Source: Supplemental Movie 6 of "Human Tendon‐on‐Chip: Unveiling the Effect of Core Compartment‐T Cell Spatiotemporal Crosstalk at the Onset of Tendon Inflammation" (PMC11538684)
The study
The authors build a microfluidic chip with human tendon cells in an aligned-fibre hydrogel (core) beside a channel lined with endothelial cells (EA.hy926). They add Jurkat T cells to the channel and film them under three conditions: non-activated T cells with untreated core, CD3/CD28-activated T cells with untreated core, and activated T cells with the core pre-treated with IL-1β.

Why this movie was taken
It belongs to the live imaging of T cell position and activity over time. T cells are green (tGFP Jurkat line; a figure legend says green cell tracker). Coloured lines appear to be tracks, already drawn in the first frame, and circles appear to mark detected cells; their colour code is not given. Single panel, epifluorescence. The condition is not labelled; by order it may be the IL-1β one, but this is unsure. The direction of the core is not marked. Methods state one image per 15 min for 24 h, but the 173 frames do not match this; no clock or scale bar.

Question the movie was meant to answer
How do individual T cells move and change position over time in the chip, and do they show any preferred direction?

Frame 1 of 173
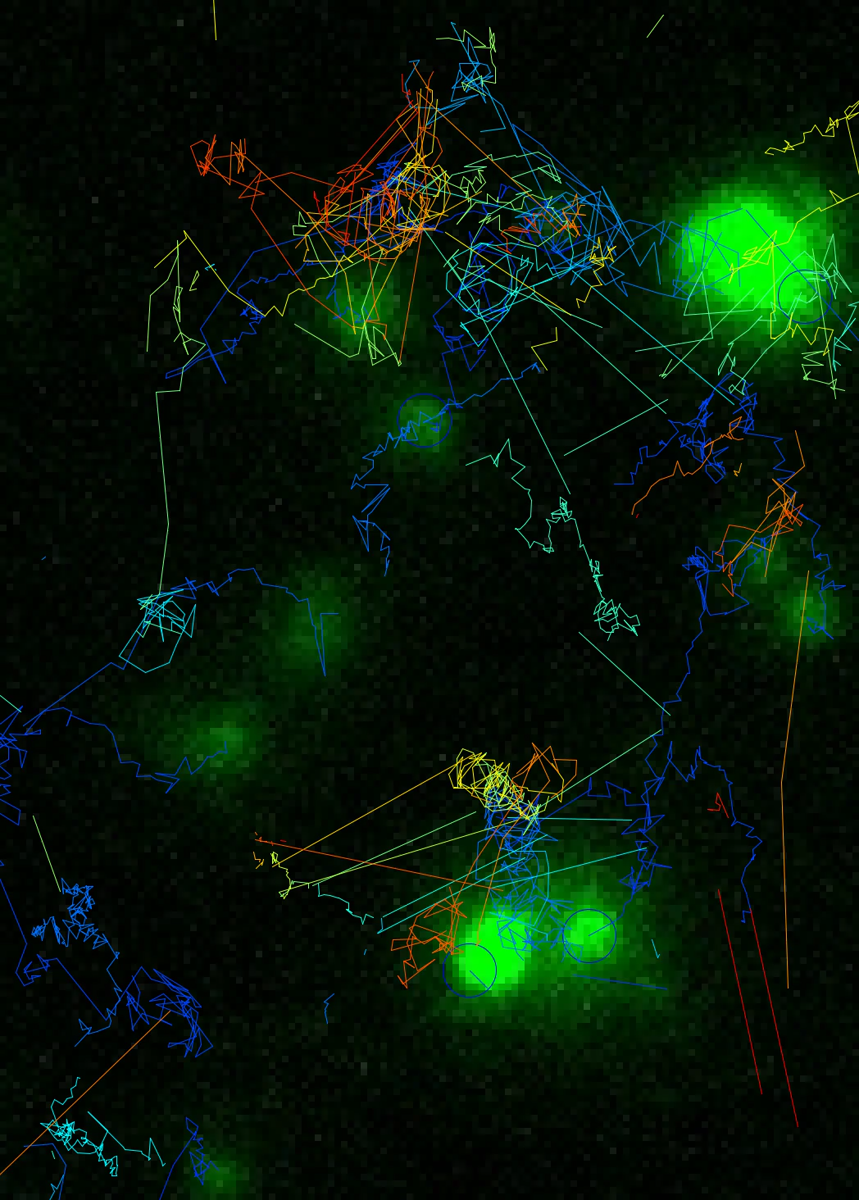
Human Jurkat T cells are sitting in a tendon-on-chip, where an EA.hy926 endothelial lining separates a vessel-like channel from a core of tendon fibroblasts in aligned-fibre hydrogel. Only the T cells are labelled, so the endothelium and core are present but unseen. In inflamed tissue generally, IL-1β makes stromal cells release chemokines and endothelium display ICAM-1 and VCAM-1. T cells then grip through the integrins LFA-1 and VLA-4 and crawl by actin-driven polarisation, and CD3/CD28 activation strengthens that adhesion. The movie asks whether individual T cells wander or drift consistently, for instance toward the core; the condition and the core's direction are unmarked.

At the start, the T cells are sparse and unevenly distributed. One large, very bright mass is wider than its neighbours and is probably several T cells clumped together, as activated Jurkats often do, though saturation glare exaggerates its size. Two bright cells lie close together, and several dim ones are probably deeper, out of focus or weakly labelled. The overlaid tracks already summarise the movement to come: many tangle around one spot, suggesting confined probing, while others meander further with no obvious shared heading. The long straight segments could be detached cells carried by fluid, but may equally be tracking mislinks.

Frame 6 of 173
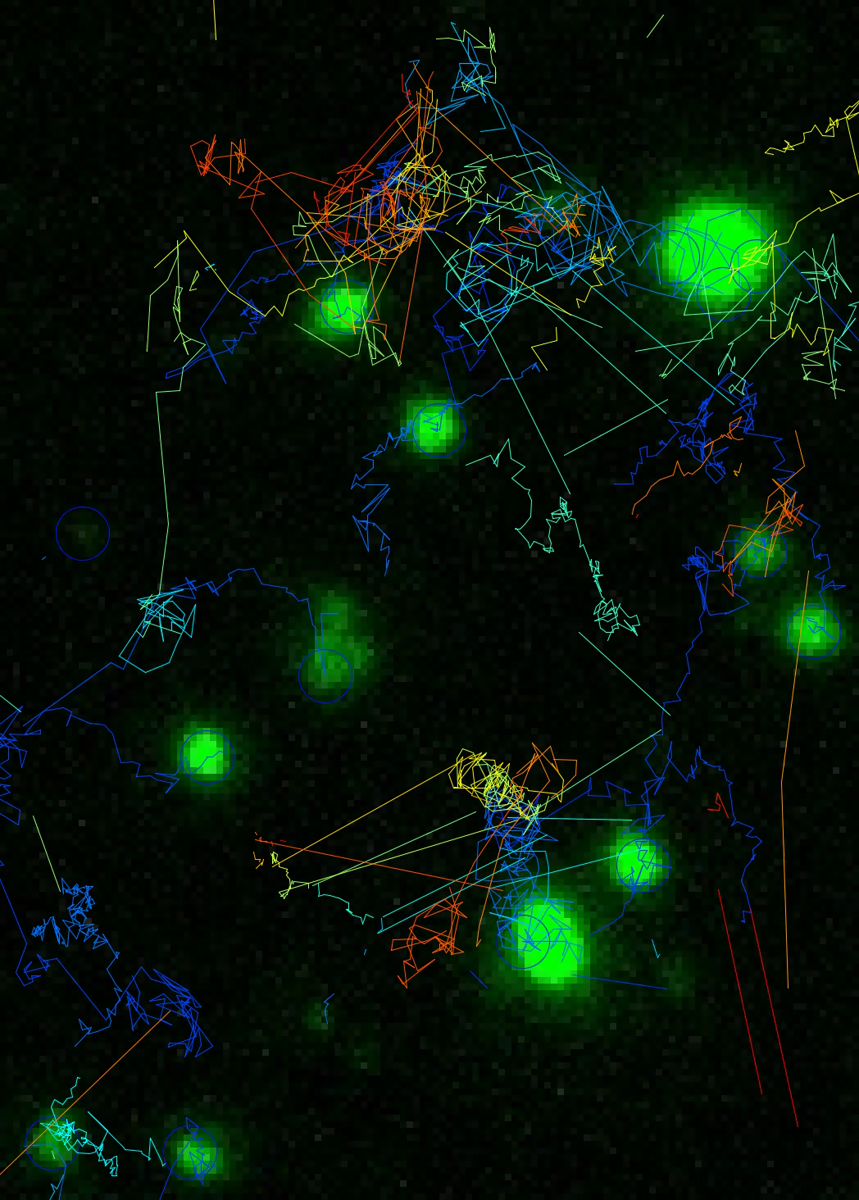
The T cells are probably settling onto the surface below them, with small individual displacements in different directions. Nearly all the dim, diffuse cells become compact and bright together over these frames. Sedimentation into the focal plane would do this, but so would a focus shift, so it is not evidence of activation or rising tGFP. It also corrects my earlier suggestion of weak labelling: most of those cells were simply out of focus.

In the lower pair, the smaller cell presses against the larger mass and then pulls away, while the mass also shifts and becomes oval. That fits a brief, weak contact between motile cells, though convection could nudge them too. The large clump near the upper edge shifts the opposite way, and most single cells barely move, which argues against one uniform flow or stage drift. One diffuse body resolves into adjoining lobes, probably two or more touching T cells rather than a division. No shared heading is evident yet.

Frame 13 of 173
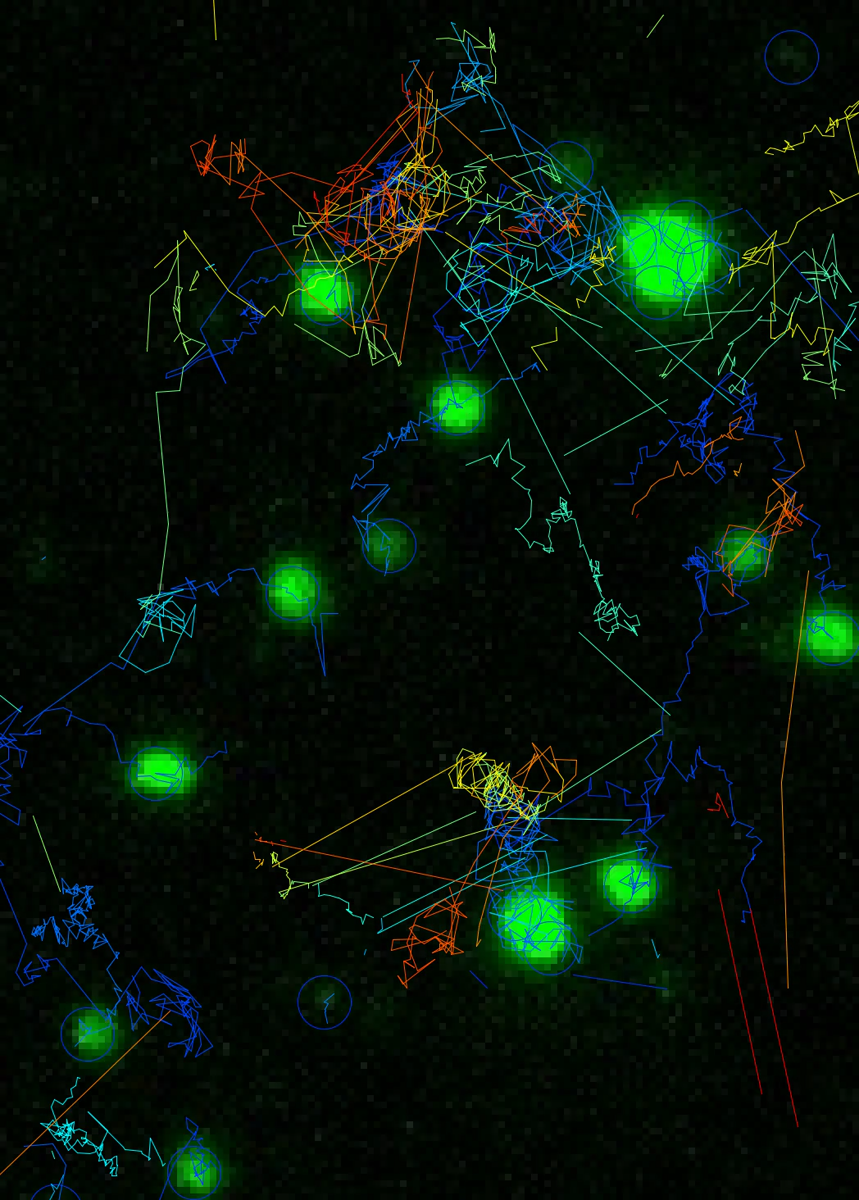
The T cells are moving independently, as expected of amoeboid cells that each set their own polarity. The cell at the left edge of the group advances steadily away from the others while its outline keeps changing, ending elongated along its path. That fits actin-driven crawling better than passive drift, though its front and rear cannot be resolved. Meanwhile the central cell creeps the opposite way, toward the large clump, which is itself shifting toward it, so one common current is unlikely.

The lobed body has come apart into a bright and a dim cell that diverge, supporting a loose contact over a stable conjugate. In the lower pair, the smaller cell again lies close to the mass without merging.

The separated dim partner stays diffuse, so my earlier "nearly all" overstated the sharpening: T cells still occupy different depths. Near the lower corner, one cell disappears as another dim cell appears nearby, and I cannot tell whether they are the same cell. There is still no shared heading.

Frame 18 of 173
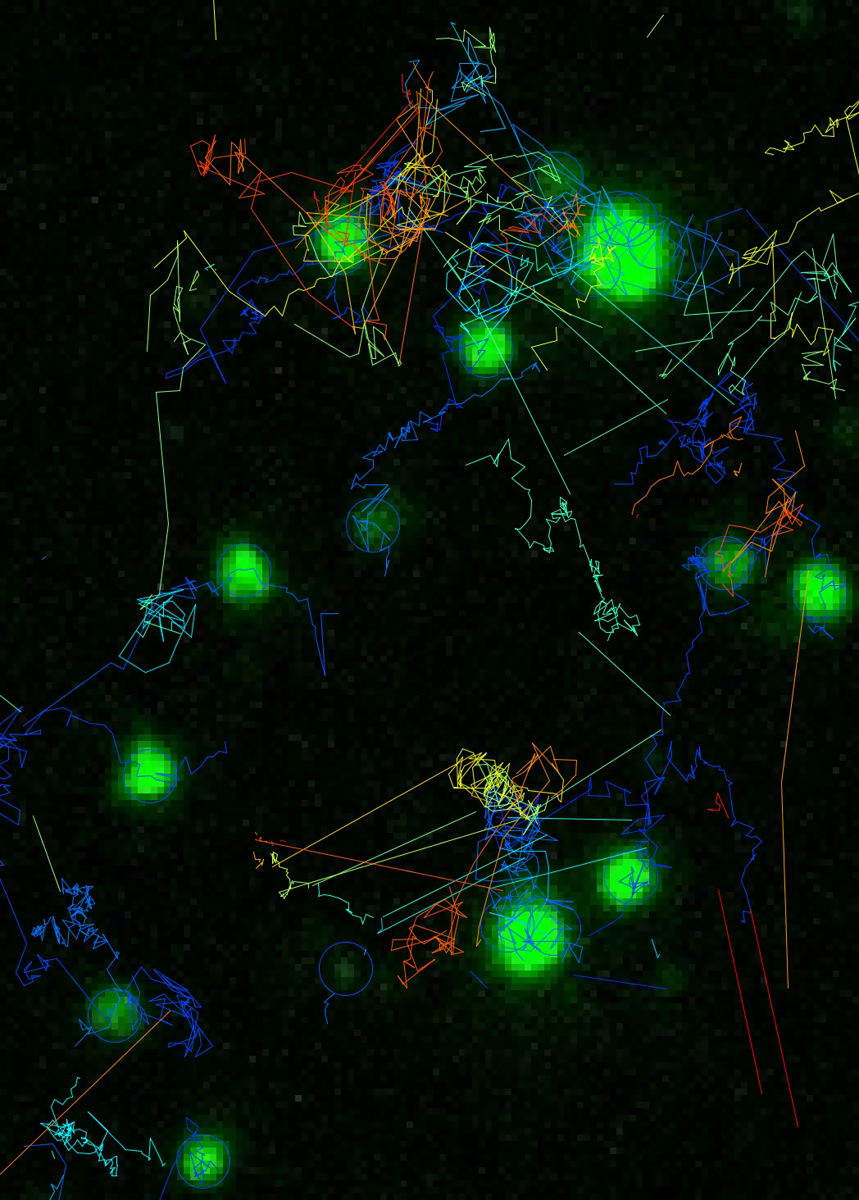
The T cells are moving in a stop-and-go way, as amoeboid lymphocytes typically do. The middle cell on the left stretches along its path, then rounds up farther forward. This fits a front that extends and grips before actomyosin pulls the rear in, although adhesion itself is not visible. The earlier left-edge crawler has stalled, and its long axis has swung across its old path, so its persistence was brief and it may be repolarising. The central cell makes one quick advance and then pauses, while the upper-left cell keeps a steadier course.

The large clump creeps sideways toward these two as one body, probably carried by its members' combined traction, while the lower pair barely shifts.

Several separate cells, including the bright one at the right margin, now share a displacement toward the clump's side of the field. That qualifies my "no shared heading": it is a partial bias, which could be guidance, weak convection or chance. Unequal speeds and stationary neighbours argue against stage drift, and with the core's side unmarked this cannot be called recruitment.

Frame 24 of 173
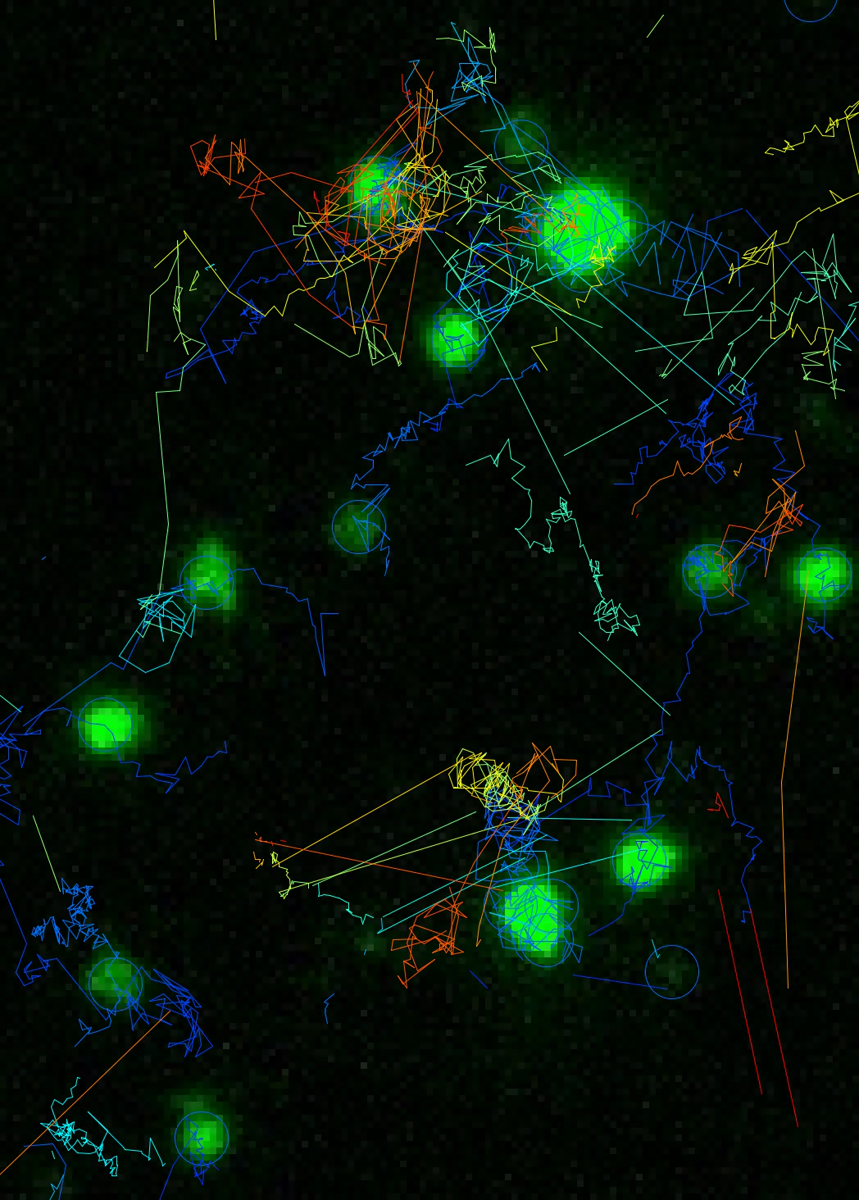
The T cells keep crawling individually, and the left-edge cell has restarted. It lengthens toward the upper edge, rounds up, then moves farther up and outward, which supports my guess that its stall was a repolarisation. The upper-left cell advances toward the same edge with a changing, uneven outline, as if repeatedly protruding and retracting. The clump moves closer to it, still travelling as one body.

The middle-left cell slows, dims and for several frames shows a darker centre, then becomes irregular. It has probably shifted out of the focal plane or spread, leaving less dye over its nucleus or a vacuole. These images cannot separate those possibilities or establish injury.

In the lower pair, the cells move apart, so their contact again did not hold.

Many cells now share an upward component, but their sideways headings differ and some barely rise. Guidance, weak convection or slight drift could contribute. Among the faint lower cells, detection switches from one to another, so some straight links may be mislinks.

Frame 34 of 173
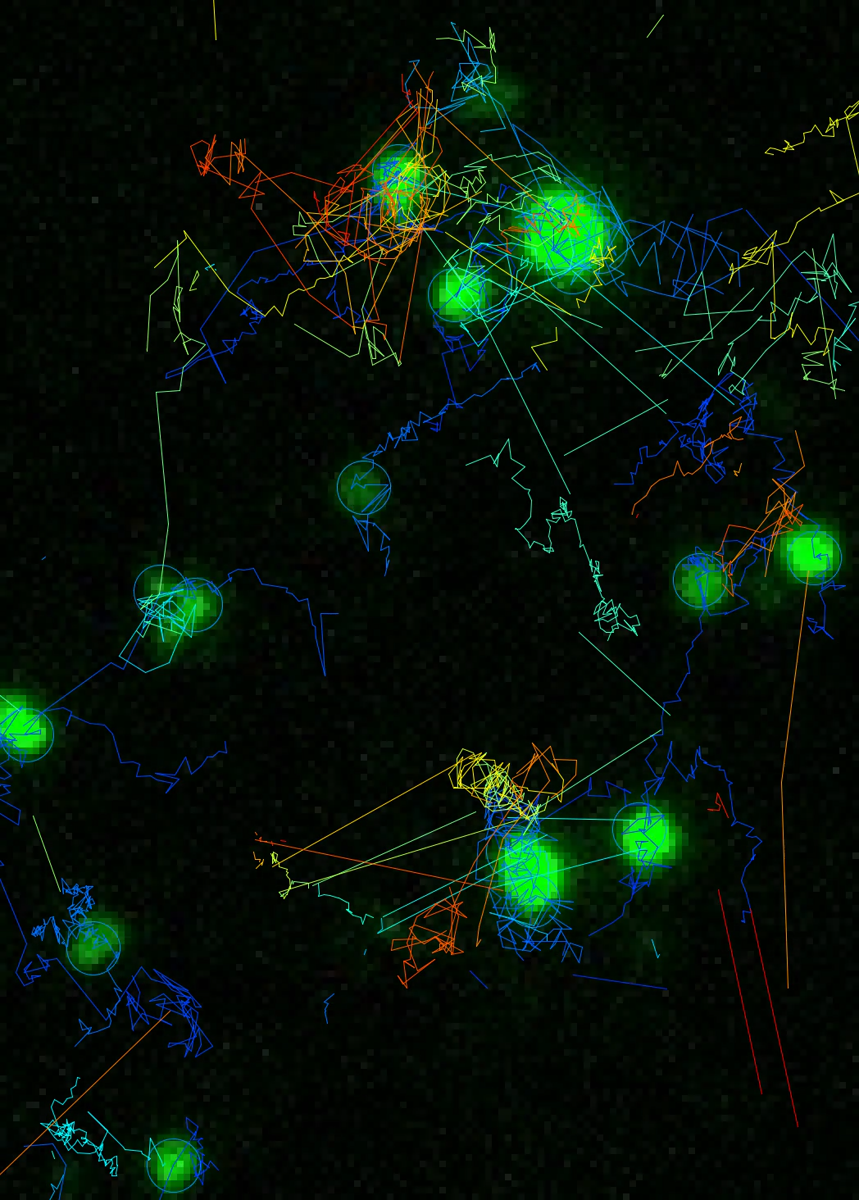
The T cells are still migrating as individuals, with pauses and bursts. The left-edge cell persists longest, continuing outward until it reaches the field boundary. The central cell barely moves for most of the interval, then makes a quick late advance toward the gap between the clump and the upper-left cell. Those two also edge toward each other, so the three draw closer. This could reflect adhesion or a local cue, but chance convergence looks the same.

The middle-left cell alternates between compact and spread, irregular outlines, and at moments looks double. Its total signal stays close to that of one cell throughout, which fits a single T cell reshaping itself around an unlabelled interior, either nucleus or vacuole, better than two overlapping cells. No mitotic figure is resolved.

The upward bias persists in several cells, including both members of the lower pair. However, the lowest cell ends up moving the opposite way and the left-edge cell travels mainly sideways, so any shared drift or guidance is incomplete.

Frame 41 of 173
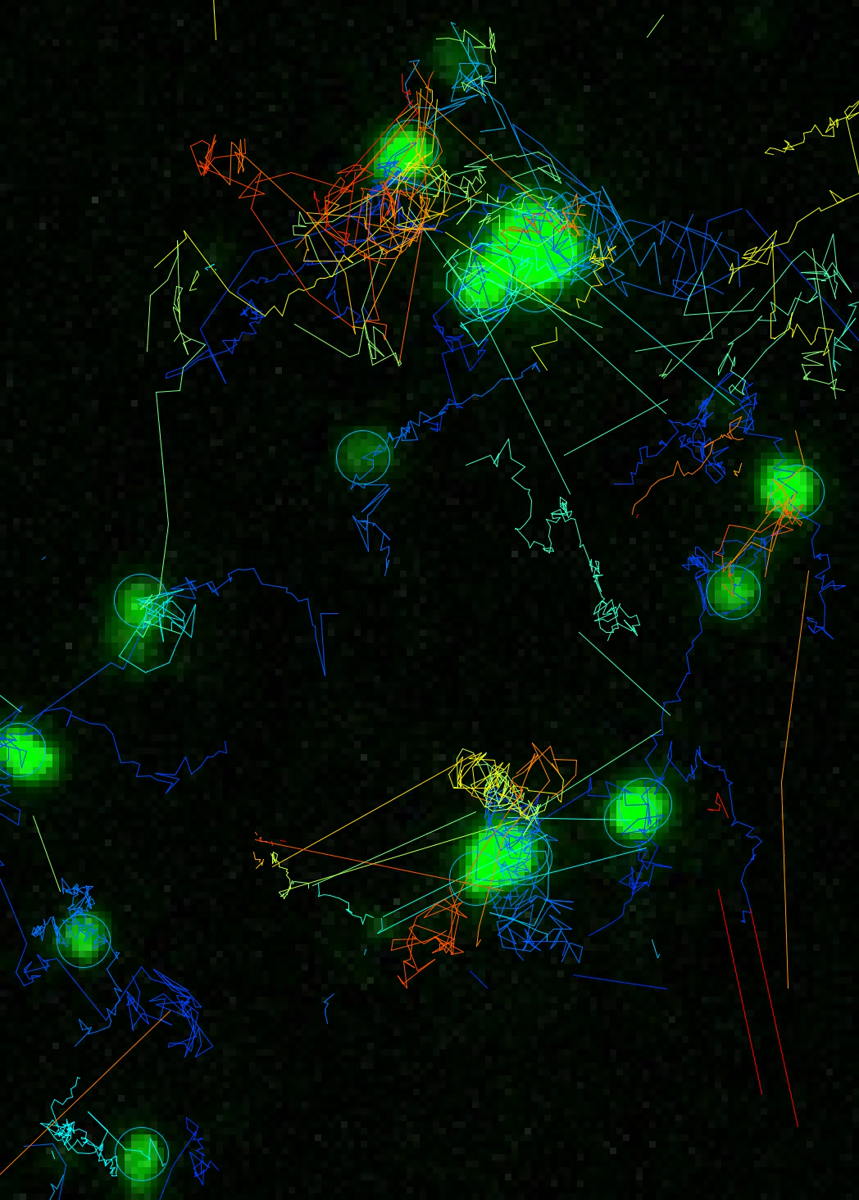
The T cells now show contacts of different durability. The central cell closes the last gap to the large clump and meets it, separates slightly, then presses in again until their signals merge. The clump also moves toward it, so the approach is mutual. Integrin-mediated adhesion between activated T cells could hold them, but overlap at different depths would look similar. The upper-left cell pulls away toward the upper edge, so the three-way convergence I noted earlier did not hold.

The middle-left cell wanders out and back by about a diameter while its outline swings between elongated, double-looking and compact. It gains no lasting signal, so this is probably one T cell extending and retracting. The lower mass stretches obliquely, as if its members are rearranging.

The left-edge cell nearly leaves the field, then an elongated cell reappears there, probably the same one after reversing. The bright right-margin cell climbs steadily while its dim neighbour first drops and moves sideways. The upward bias thus persists in many cells, but independent motion continues alongside it.

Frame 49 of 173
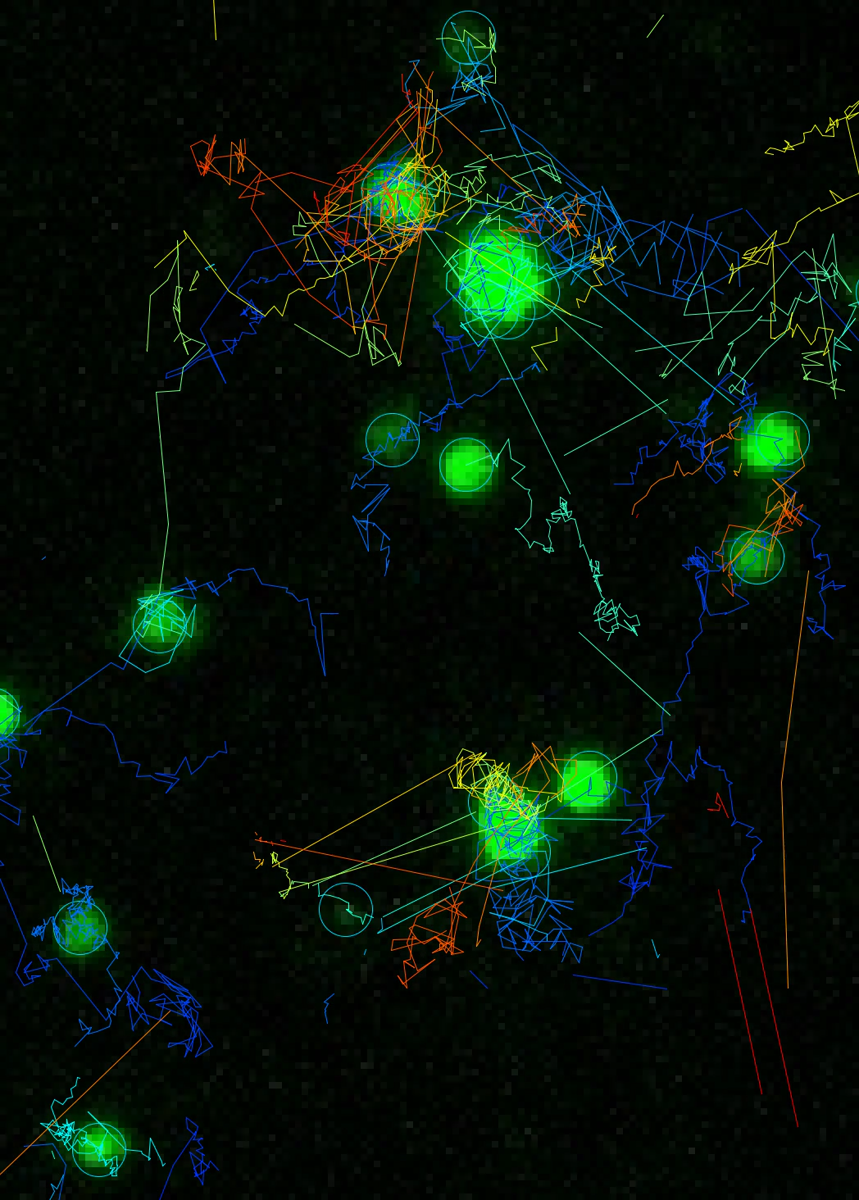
The T cell that had joined the large clump now breaks away, so that contact was also transient. It first swings around the clump's margin as an attached lobe, narrows to a small point of contact, then appears about two and a half cell diameters away one frame later as a compact, round cell. The slow phase fits rolling or crawling over its neighbours with a shrinking adhesive patch, probably as integrin bonds release. The final jump is faster than most movement here, so a burst of crawling or a push by fluid after release are both possible. It runs against the upward bias, which argues against a single current.

The clump rounds up and shifts toward the upper-left cell, which has reversed its climb and turned back toward it. The smaller cell of the lower pair returns almost to the oval mass, renewing an earlier contact. The middle-left cell keeps reshaping almost on the spot, at times ring-like or crescent-shaped around a dark centre, while both right-margin cells keep climbing. T cells are thus repeatedly meeting and leaving, with no unified heading.

